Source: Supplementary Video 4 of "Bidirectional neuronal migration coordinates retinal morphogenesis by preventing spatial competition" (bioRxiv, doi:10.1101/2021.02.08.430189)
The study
The authors film newborn photoreceptors in the developing retina of living zebrafish embryos, and test what the cytoskeleton does in positioning their cell bodies. Photoreceptors are born at the apical surface of the retina and later function there.

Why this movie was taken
It is a microtubule perturbation. Human Stathmin1, a microtubule-destabilising protein, is overexpressed from a heat-shock promoter in scattered cells by DNA injection (hsp70:Stathmin1-mKate2, yellow). ath5:GFP-CAAX (magenta) outlines the membranes of early neurogenic progenitors and their progeny. A blue dot marks the photoreceptor being followed. Two parts, each an example, play one after the other, with title cards; no control is mentioned. Light-sheet imaging; the methods give one stack every 5 min for about 16 h at 28.5 °C. Clock in hours:minutes; the last frame reads 08:25, and it is unsure whether the clock restarts in part 2. Scale bar 5 µm. The frames seen do not label which end is apical.

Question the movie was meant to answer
How does the cell body of a Stathmin1-overexpressing photoreceptor move, if at all, over time, and does this differ between the two examples?

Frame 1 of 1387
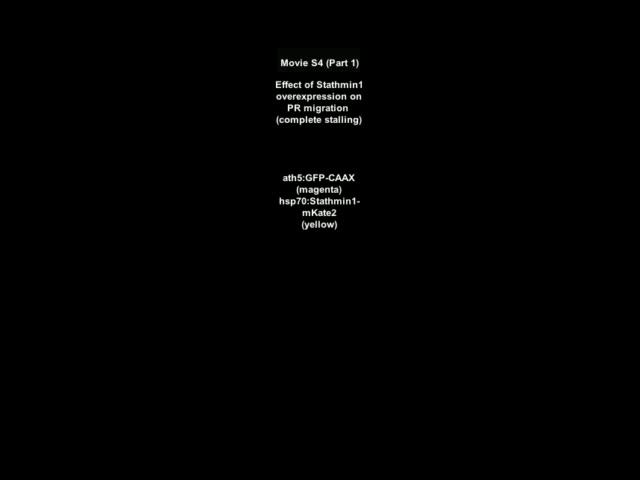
Newborn photoreceptors are the cells under test here. They arise from divisions at the apical surface of the retinal neuroepithelium, a crowded layer of elongated cells where incoming progenitors also need apical space to divide. In the zebrafish retina, other work indicates that young photoreceptors do not simply stay at their birthplace: the cell body moves basally for a time, then returns to the apical side where it will function. Such a move could be driven by microtubules, which can carry or push the nucleus along the cell's long axis, or by actomyosin contractility.

Stathmin1 tests the microtubule option. It sequesters tubulin dimers and promotes catastrophe, so excess protein should thin out the microtubule array. Because expression is mosaic, a stalled cell would point to a need within that cell, although stress from overexpression is an alternative, and no control is shown. Stathmin1-mKate2 reports which cells carry the protein, not how far their microtubules have been lost; GFP-CAAX outlines the membranes of ath5-lineage cells.

No cell is visible yet. The opening card announces part 1 as "complete stalling", which is the authors' classification, so the cell body's starting position and any movement remain to be seen.

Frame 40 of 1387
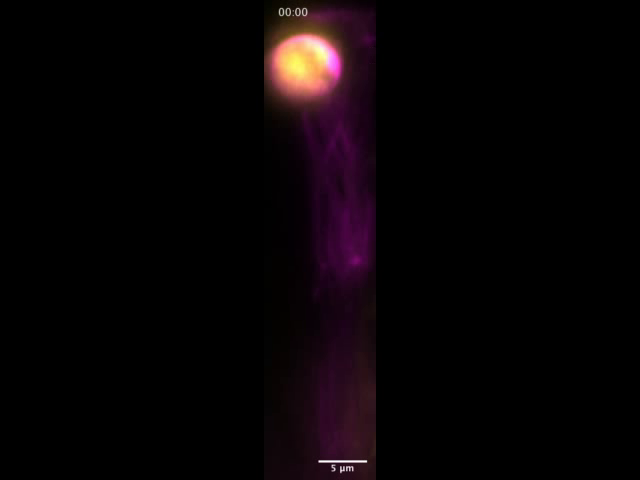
The Stathmin1-expressing cell starts the clock rounded up, probably a progenitor in mitosis at the apical surface, about to produce the photoreceptor to be followed. Its body is close to spherical, roughly 7 µm across, and carries both Stathmin1-mKate2 and GFP-CAAX, which places it in the ath5 lineage. The slender GFP-CAAX-labelled processes of neighbours run away from it along the tissue depth, so the side where it sits is most likely apical, although this is inferred.

In this epithelium, progenitors normally round up apically by stiffening their actomyosin cortex. Stathmin1-mKate2 fills the cell without a clear nuclear outline, which would fit nuclear envelope breakdown but does not prove it. Rounding from microtubule loss or stress is an alternative. A division next would favour mitosis and show that enough microtubules remain to build a working spindle. This single timepoint gives the starting position but says nothing yet about stalling.

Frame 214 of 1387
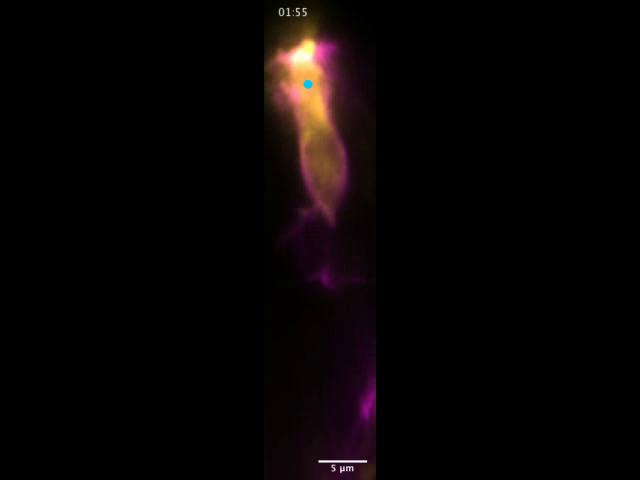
The progenitor has probably divided, and its daughters now part: one leaves basally while the marked one stays at the presumed apical surface. Already at 00:05 the sphere has given way to a smaller, irregular cell, with a nucleus-like darker interior soon after and a dim, out-of-focus profile beside it. This supports the mitosis reading, though cytokinesis itself is not shown. If so, enough microtubules remained to divide.

The marked cell reshapes without leaving. By 00:50 it is about 10–11 µm long, with a Stathmin1-mKate2-rich apical cap and fine basal threads, then it collapses into a lobed sphere by 01:00, its marked position shifting by only 2–3 µm. The lobes last until about 01:25 and the outline is smooth by 01:35, so this looks more like transient blebbing than death. Elsewhere, microtubule loss releases GEF-H1 and activates RhoA (PMC7399486), a possible cause here; overlapping cells could also contribute.

From 01:40 a second body with its own nucleus slides out basally beside the marked cell, its nucleus going from about 5 to 8 µm below the dot by 01:55. It is most likely the sister.

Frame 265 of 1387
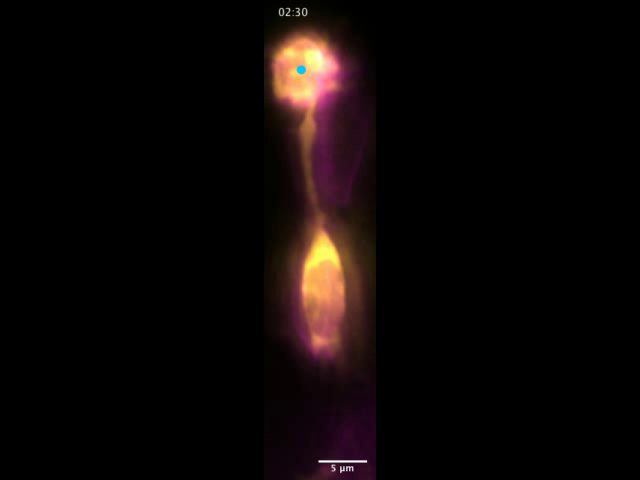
The probable sister now translocates basally while the marked photoreceptor stays at the presumed apical surface. From 01:55 to 02:30 the sister's nucleus-like centre travels about 13 µm, trailing a process that thins as it lengthens and still reaches toward the surface. The marked cell stays within about 1.5 µm, its small net shift being apical.

In the zebrafish retina, ath5 progenitors often produce a photoreceptor precursor and a ganglion cell, so the sister is probably a ganglion cell translocating. It also carries Stathmin1-mKate2, so expression does not block all cell body movement here. Ganglion cell translocation itself normally relies on a stabilised apical microtubule array and a basal attachment, with a multipolar mode as backup (PMC5767219), so enough microtubules may survive in this cell at this point.

The marked cell is not inert. It rounds up by 02:00, then its outline stays lobed and spiky through 02:30, consistent with a contractile cortex that produces no net basal movement. Stress remains possible. No basal process of its own can be distinguished, so lost shape or attachment could contribute to the stall.

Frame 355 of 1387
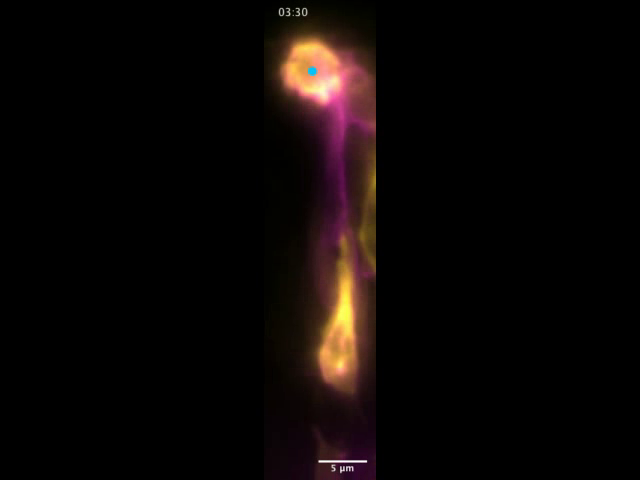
The marked photoreceptor remains stalled at the presumed apical surface, while its probable ganglion-cell sister falters and withdraws its apical process. The marked cell body stays within about 2 µm of where it began this hour, with no net basal movement. Its shape keeps cycling: stretched sideways at 02:50, smoother and ovoid at 03:10, tapered basally at 03:20, then round and lobed again by 03:30. The taper is brief and does not carry the body with it, so the cortex seems able to deform the cell but not move it.

The sister's nucleus gains only about 6 µm in the hour because it slips back by 3–4 µm between 02:40 and 02:55 before advancing again, so its own descent is not steady either. Its process still reaches the marked cell at 03:00, but by 03:10 ends free below it, in a hooked tip that then recedes several micrometres. Other work describes loss of the apical process late in ganglion-cell translocation (PMC5767219), which supports that identity. The strand remaining under the marked cell carries GFP-CAAX but little Stathmin1-mKate2, so it probably belongs to a neighbour.

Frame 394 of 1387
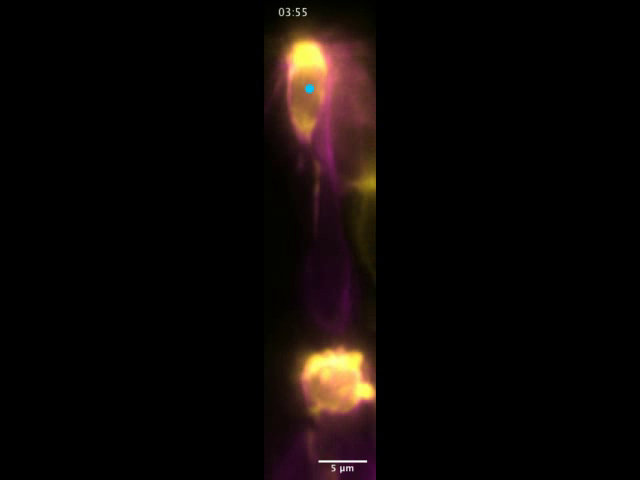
The marked photoreceptor recovers an elongated, polarised shape but hardly changes position. Still round and lobed until 03:40, it narrows from about 6 to 4 µm and lengthens to roughly 10 µm by 03:55. Its apical end stays put while the nucleus-like interior settles about 2 µm basally, beneath a cap rich in Stathmin1-mKate2, so this is mostly reshaping around a fixed apical end. The cap may be cytoplasm displaced above the nucleus. A fine Stathmin1-mKate2-positive thread now lies below the cell, possibly its own basal process, which would weaken my suggestion that lost attachment explains the stall; continuity is not clear.

The sister absorbs its apical process by 03:45, advancing about 3 µm, puts out fine side projections, then turns round and lobed. Ganglion cells can become multipolar after detaching, but the bleb-like bulges also fit excess contractility or stress. The strand beside the marked cell leads to a dim GFP-CAAX-outlined body, supporting its assignment to a neighbour.

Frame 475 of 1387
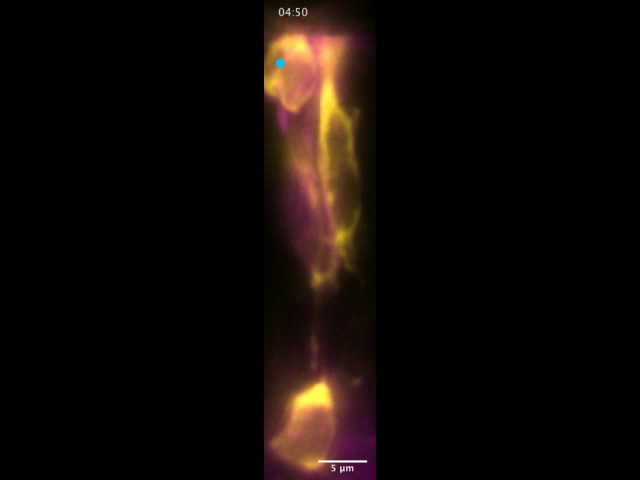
The marked photoreceptor fails to sustain its elongation: its body springs back to the presumed apical surface and rounds up again. After settling basally by less than 1 µm until 04:00, its nucleus-like interior moves about 3 µm apically by 04:50, while the basal taper shortens and the outline becomes broad and lobed from 04:30. The 03:55 reshaping was therefore not the start of a translocation. The fine thread below it is no longer resolved, so whether it has a basal process remains open. Cortical contraction could drive the recoil, though crowding may contribute.

The probable ganglion-cell sister blebs strongly at 04:00, then turns angular, elongates by 04:20 and shifts roughly 4–5 µm basally. This recovery argues against the blebbing being terminal.

A second Stathmin1-mKate2-positive cell, entering from the side, keeps a slender body and, by 04:40, a visible apical process running to the surface. Expression therefore does not inevitably round cells, although dose and microtubule loss may differ between cells.

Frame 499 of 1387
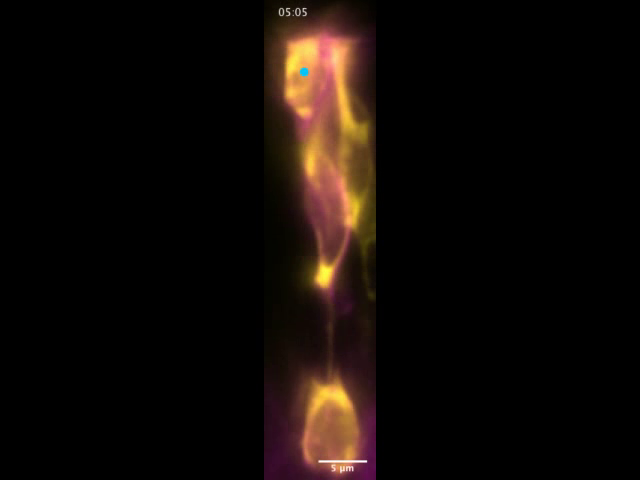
The marked photoreceptor stays stalled at the presumed apical surface while its cortex goes on remodelling. A side bulge still prominent at 04:55 is drawn in by 05:00, and the body narrows to about 4 µm by 05:05 without lengthening or moving basally by more than about 1 µm. Its shape changes remain uncoupled from translocation, as expected if contractility acts around the cell without a directed push on the nucleus.

The probable ganglion-cell sister also pauses. Its wedge of Stathmin1-mKate2-rich cytoplasm on the apical side spreads into a thinner crescent around the nucleus, and only short spikes appear there.

The neighbouring body between them gathers a compact Stathmin1-mKate2-rich swelling at its basal end by 05:05, with a thin beaded thread continuing toward the sister. This neighbour therefore probably expresses Stathmin1 too, unless it overlaps the second positive cell. Its thread leaves the base of its body, whereas the one seen at 03:55 lay above that body, directly under the marked cell, so a short-lived basal process of the marked cell remains possible. Slender processes can thus persist despite expression, though microtubule loss in each cell is unmeasured.

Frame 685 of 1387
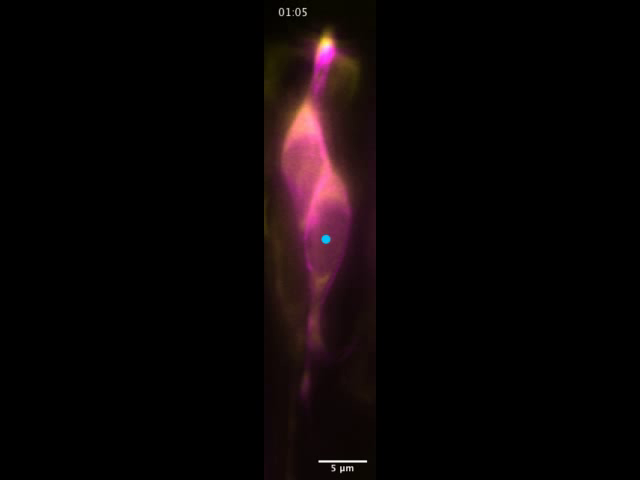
Part 1 ends at 05:05 with its marked photoreceptor still at the presumed apical surface, and the clock restarts in part 2, a second example the authors call "loss of directionality". Here the marked photoreceptor does translocate: from 00:00 to 01:05 its nucleus-like interior moves about 17 µm basally. It averages roughly 0.3 µm/min until 00:45, slips back by 1–2 µm at 00:50, gains little until 01:00, then jumps almost 4 µm by 01:05. The descent is therefore uneven but still basal overall.

Two rounded, adjoining cells, probably fresh sisters, become spindle-shaped by 00:20. Both keep tapered apical processes converging on one bright tip, and a thin basal process is visible below the marked cell from 00:10. This cell therefore has the polarised, attached shape that part 1's photoreceptor could not sustain. The sister moves basally too, by about 10 µm.

Stathmin1-mKate2 becomes more evident over the interval, filling the cytoplasm apical to each nucleus. Early movement may rely on microtubules that survive a low or still-rising dose, or on another force; the different display levels cannot settle which.

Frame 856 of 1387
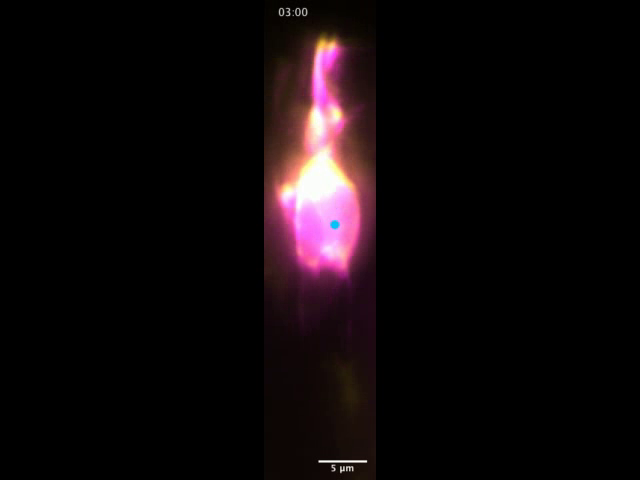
The marked photoreceptor can still move but no longer holds a direction. Its body reaches its deepest point, about 25 µm below its start, at 01:15, then swings repeatedly: about 9 µm apically by 01:25, 5 µm basally by 01:35, 12–13 µm apically by 01:55, 11 µm basally by 02:10, 11 µm apically by 02:30 and 8 µm basally by 02:50. It ends only about 1.5 µm apical of its 01:05 position. Single runs in either direction reach about 1 µm/min. Unperturbed photoreceptors filmed in the same study slip back by less than 2 µm during descent, so this is not ordinary unevenness.

Force generation therefore persists while its polarity fails, with actomyosin probably powering the swings. Stathmin1-mKate2 and GFP-CAAX brighten together, mostly after the first reversal and as the two bodies crowd, so brightness does not date the loss of a microtubule bias. The basal process gives way to a rounded base by 01:20 and is rebuilt only as short-lived processes and fine threads around 02:00–02:15, so unstable basal anchorage could contribute.

The probable sister shares the disorder: above the marked cell until 02:15, it lies deeper by 02:35 and alongside by 03:00, although overlap leaves the identities dependent on the authors' tracking. Apical processes still reach the surface but become swollen and irregular by 03:00, with a side bulge, suggesting contractility or stress.

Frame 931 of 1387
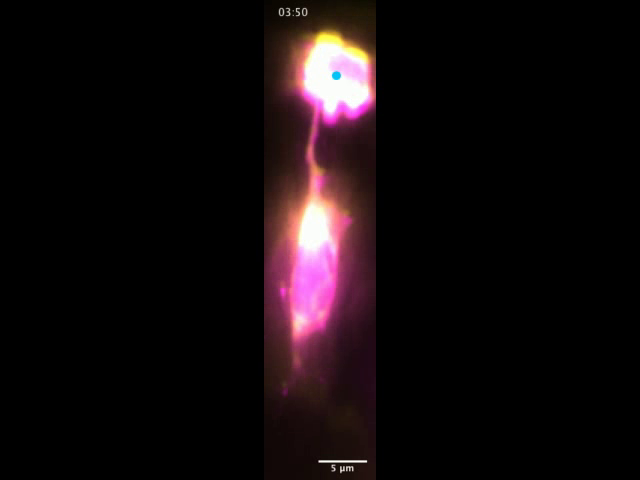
The marked photoreceptor's swings end in a full return to the presumed apical surface. Its body moves 15–16 µm apically, some 9 µm of it between 03:05 and 03:15, about three times its initial basal speed but little different from its fastest earlier runs. It slows, is close under the surface by about 03:30, and rounds up there; whether it stays remains open.

Loss of a microtubule-based basal push, with the actomyosin cortex still contracting, could let the body recoil along its apical process. Unperturbed photoreceptors in the same study also return in leaps, of up to about 4–5 µm in five minutes, so part of this speed may be normal apical motility. A large basal bulge at 03:40 is mostly drawn in by 03:50, resembling the lobed, stalled cell of part 1; stress remains possible.

The sister also packs against the surface by 03:15–03:20, then becomes spindle-shaped and moves about 10 µm basally from 03:30, trailing a thinning apical process, with a thin basal process from 03:30. Directed movement thus persists in a strongly Stathmin1-mKate2-positive cell, perhaps a ganglion cell with a different force source. Their overlap makes identities depend on the authors' tracking.

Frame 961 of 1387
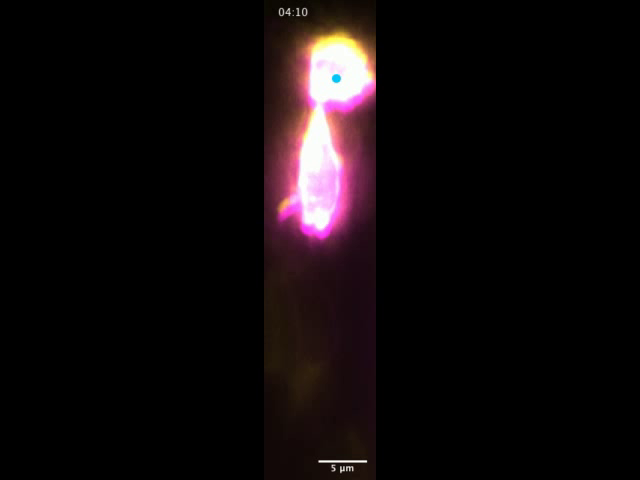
The probable sister now loses direction as well, reversing and recoiling to just beneath the marked photoreceptor. Its body first sinks another 3–4 µm basally and rounds up by 03:55, with side blebs and no basal process still visible. It then runs about 14 µm apically by 04:10, close to 1 µm/min, as its thinning apical process shortens. A swelling on that process moves toward the surface ahead of the body, probably cytoplasm squeezed along it. Lost basal attachment plus cortical contraction or process tension would explain the recoil, much as I proposed for the marked cell.

This weakens my earlier reading that the sister kept directed movement through a different force source, and leaves its ganglion-cell identity less secure.

The marked photoreceptor stays at the presumed apical surface, shifting by no more than about 1 µm, while its cortex turns angular at 04:00, ragged at 04:05 and rounder by 04:10. Motility therefore outlasts directional control in this pair, although overexpression stress could contribute.

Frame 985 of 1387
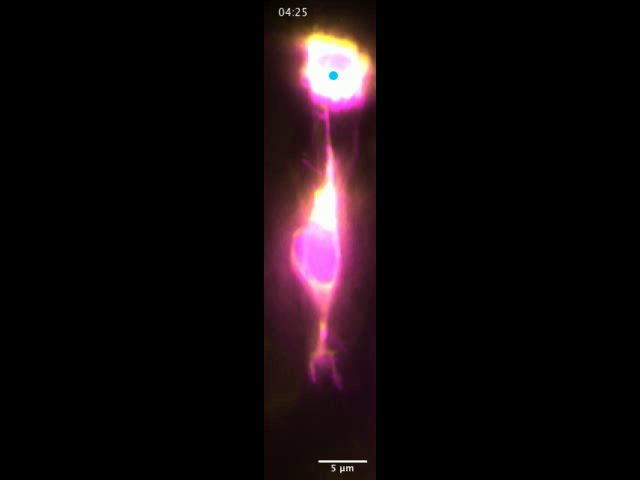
The probable sister reverses again, and this time it rebuilds a basal process as it moves. Its nucleus travels about 7–8 µm basally by 04:25, fastest from 04:15 to 04:20 (roughly 0.8 µm/min). The base, blunt and lobed at 04:10, tapers by 04:15, sends out fine threads by 04:20, and by 04:25 has a single shaft ending in a forked tip about 10 µm below the nucleus. Basal polarity is therefore unstable rather than permanently lost. The threads look like actin-rich filopodia and the fork like a growth cone, which gives back some support to ganglion-cell identity. New basal attachment could help pull the body, but descent starts before the threads are resolved, so contraction of apical cytoplasm may also push it. That Stathmin1-mKate2-rich cytoplasm, a thick column at 04:15, narrows to a thread still reaching the marked cell.

The marked photoreceptor stays at the presumed apical surface, its outline angular then lobed, with only a transient side filament at 04:20 and no visible basal process.

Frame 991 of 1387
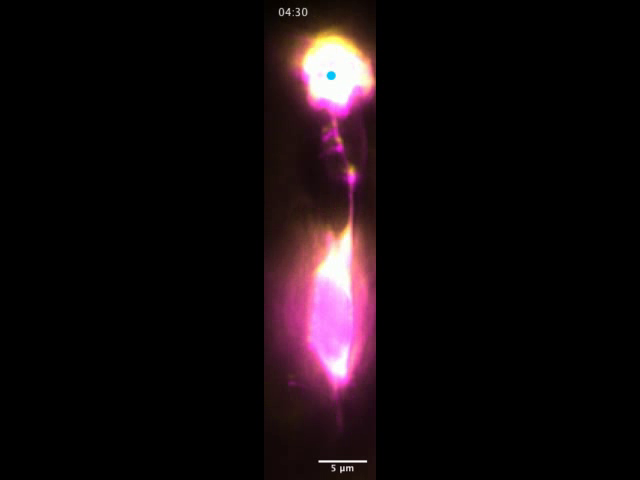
The probable sister speeds up basally, and its body moves into the space its new basal process had just opened. The nucleus advances about 6 µm in five minutes (over 1 µm/min, its fastest descent so far) and elongates from roughly 6 to 9 µm. The short shaft is no longer distinct, and the body's base now sits where the fork was, with a fine thread reaching about 4 µm further. A wedge of Stathmin1-mKate2-rich cytoplasm has appeared ahead of the nucleus, so the nucleus may be drawn along by traction at the front, although squeezing from behind could produce the same stretch.

The apical process is pulled out to a thread about 12 µm long, carrying bead-like swellings and side filaments near the marked cell. In other neurites, stretch or microtubule loss causes such beading, so either is plausible here.

The marked photoreceptor remains at the presumed apical surface, rounder above and lobed below, without net movement.

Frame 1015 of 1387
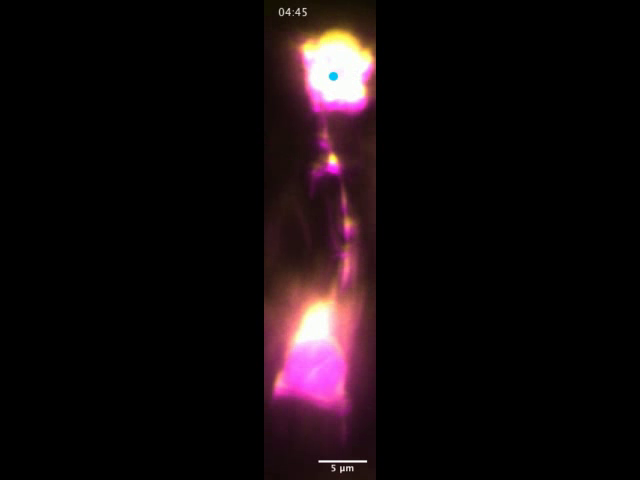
The probable sister keeps descending and then stalls, having lost its pointed leading end. Its nucleus moves about 2 µm basally by 04:35, 4 µm more by 04:40, and hardly at all by 04:45. The Stathmin1-mKate2-rich wedge ahead of the nucleus is gone by 04:40, leaving the nucleus against a blunt base with most bright cytoplasm apical to it. The nucleus has probably caught up with the front, by traction or squeezing from behind. By 04:45 the cell has widened to about 6 µm, with a slightly concave base between two corners. This suggests cortex under tension between attachments, although it could instead be meeting a basal barrier.

The apical process stretches to nearly 20 µm, its beads shifting and a side filament appearing only at 04:40. A long tether thus survives despite Stathmin1.

The marked photoreceptor narrows and tapers basally at 04:40, then broadens and becomes lobed, its position changing by less than 1 µm.

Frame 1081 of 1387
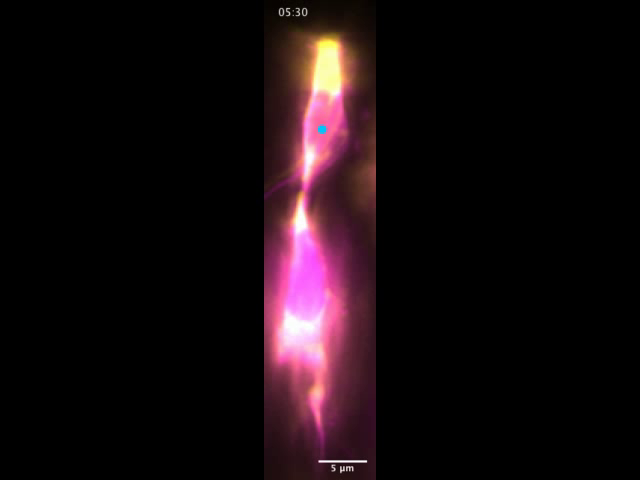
The marked photoreceptor leaves the presumed apical surface again, so its return at 03:50 was only a pause. Its lobed cortex smooths and the body narrows by 05:05 with about 1 µm of basal movement. It sinks roughly another 1 µm by 05:20, then over 3 µm by 05:30. Reshaping thus precedes most of the displacement, as if the cell must repolarise before its body moves. Stathmin1-mKate2-rich cytoplasm now forms a narrow column apical to the nucleus, and the base tapers into a process, though this overlaps the sister's apical process.

The probable sister moves oppositely: its nucleus recoils about 6 µm apically by 05:05, pauses, then gains roughly 3 µm, shortening the tether. It is three-cornered at 05:05, held between the apical tether, a side extension and a basal process, and the basal process outlasts the side one, thickening by 05:20. Its bright cytoplasm shifts to the basal side. In both cells cytoplasm gathers behind the nucleus, fitting rear contraction, although passive displacement would look similar.

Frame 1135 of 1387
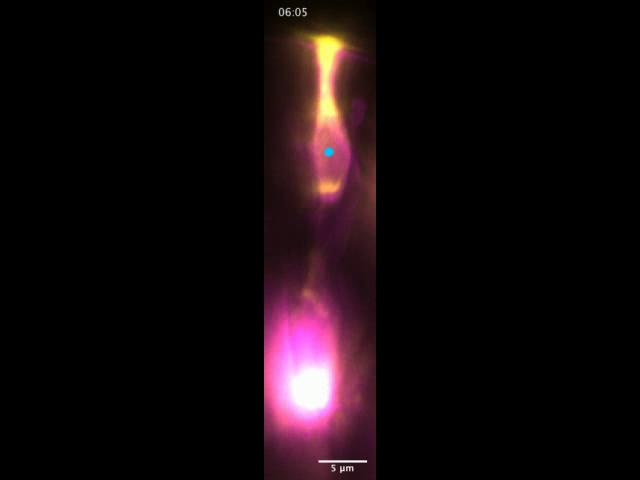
The marked photoreceptor resumes its basal descent, but only after hesitating. Its nucleus wavers by about 1 µm either way until 05:50, then sinks some 2–3 µm by 06:05. The apical process lengthens from about 5 to 7–8 µm and pinches into a neck, while its foot stays fixed at the presumed apical surface. The base is blunt by 05:50 and no basal process is resolved, so the one I described at 05:30 was probably mostly the sister's apical process. Squeezing of Stathmin1-mKate2-rich apical cytoplasm could push the body, but stretching by another force would look the same.

The probable sister reverses again, its nucleus running about 4–5 µm basally from 05:35 to 05:40. Its bright cytoplasm remains basal, now ahead of the nucleus, which weakens my rear-contraction reading for this cell. Its apical tether becomes beaded and kinked by 05:45 and is barely detectable by 06:05, perhaps detached, though the cell also drifts out of focus.

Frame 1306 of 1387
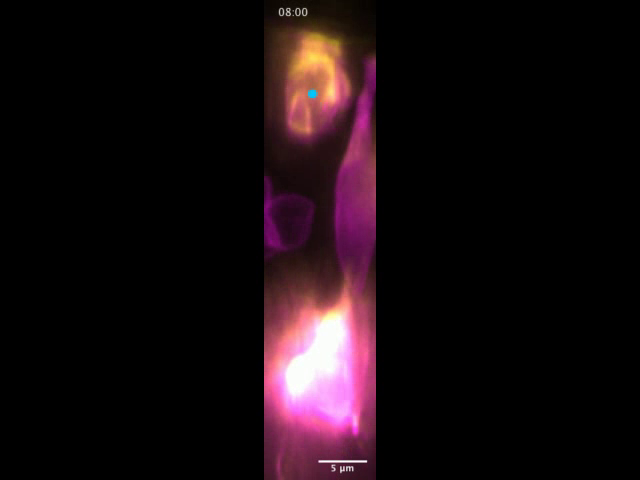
The marked photoreceptor turns back again, abandoning its second descent at only about a third of the greatest depth of its first. Its body climbs about 6 µm apically from 06:05 to 07:20, under 0.1 µm/min on average and far slower than the recoil at 03:05–03:15. It then dips and returns by about 3 µm, ending at the presumed apical surface. The apical neck shortens and thickens into a cap as the nucleus rises, as if cytoplasm were displaced around it. A thin basal process appears at 06:35–06:40 but is gone by 06:50, so the cell can start basal polarity without keeping it. By 08:00 it is rounded and lobed, fitting an active cortex without stable microtubule guidance, or stress.

The probable sister stays basal, cycling between tapered, round and angular shapes, with no apical tether visible, which supports detachment.

A neighbour with GFP-CAAX but little Stathmin1-mKate2 keeps a smooth spindle shape and an apical process that at first ends in a blunt knob below the surface. This suggests the disorder is cell-intrinsic, although its identity is unknown, so it is not a matched control.

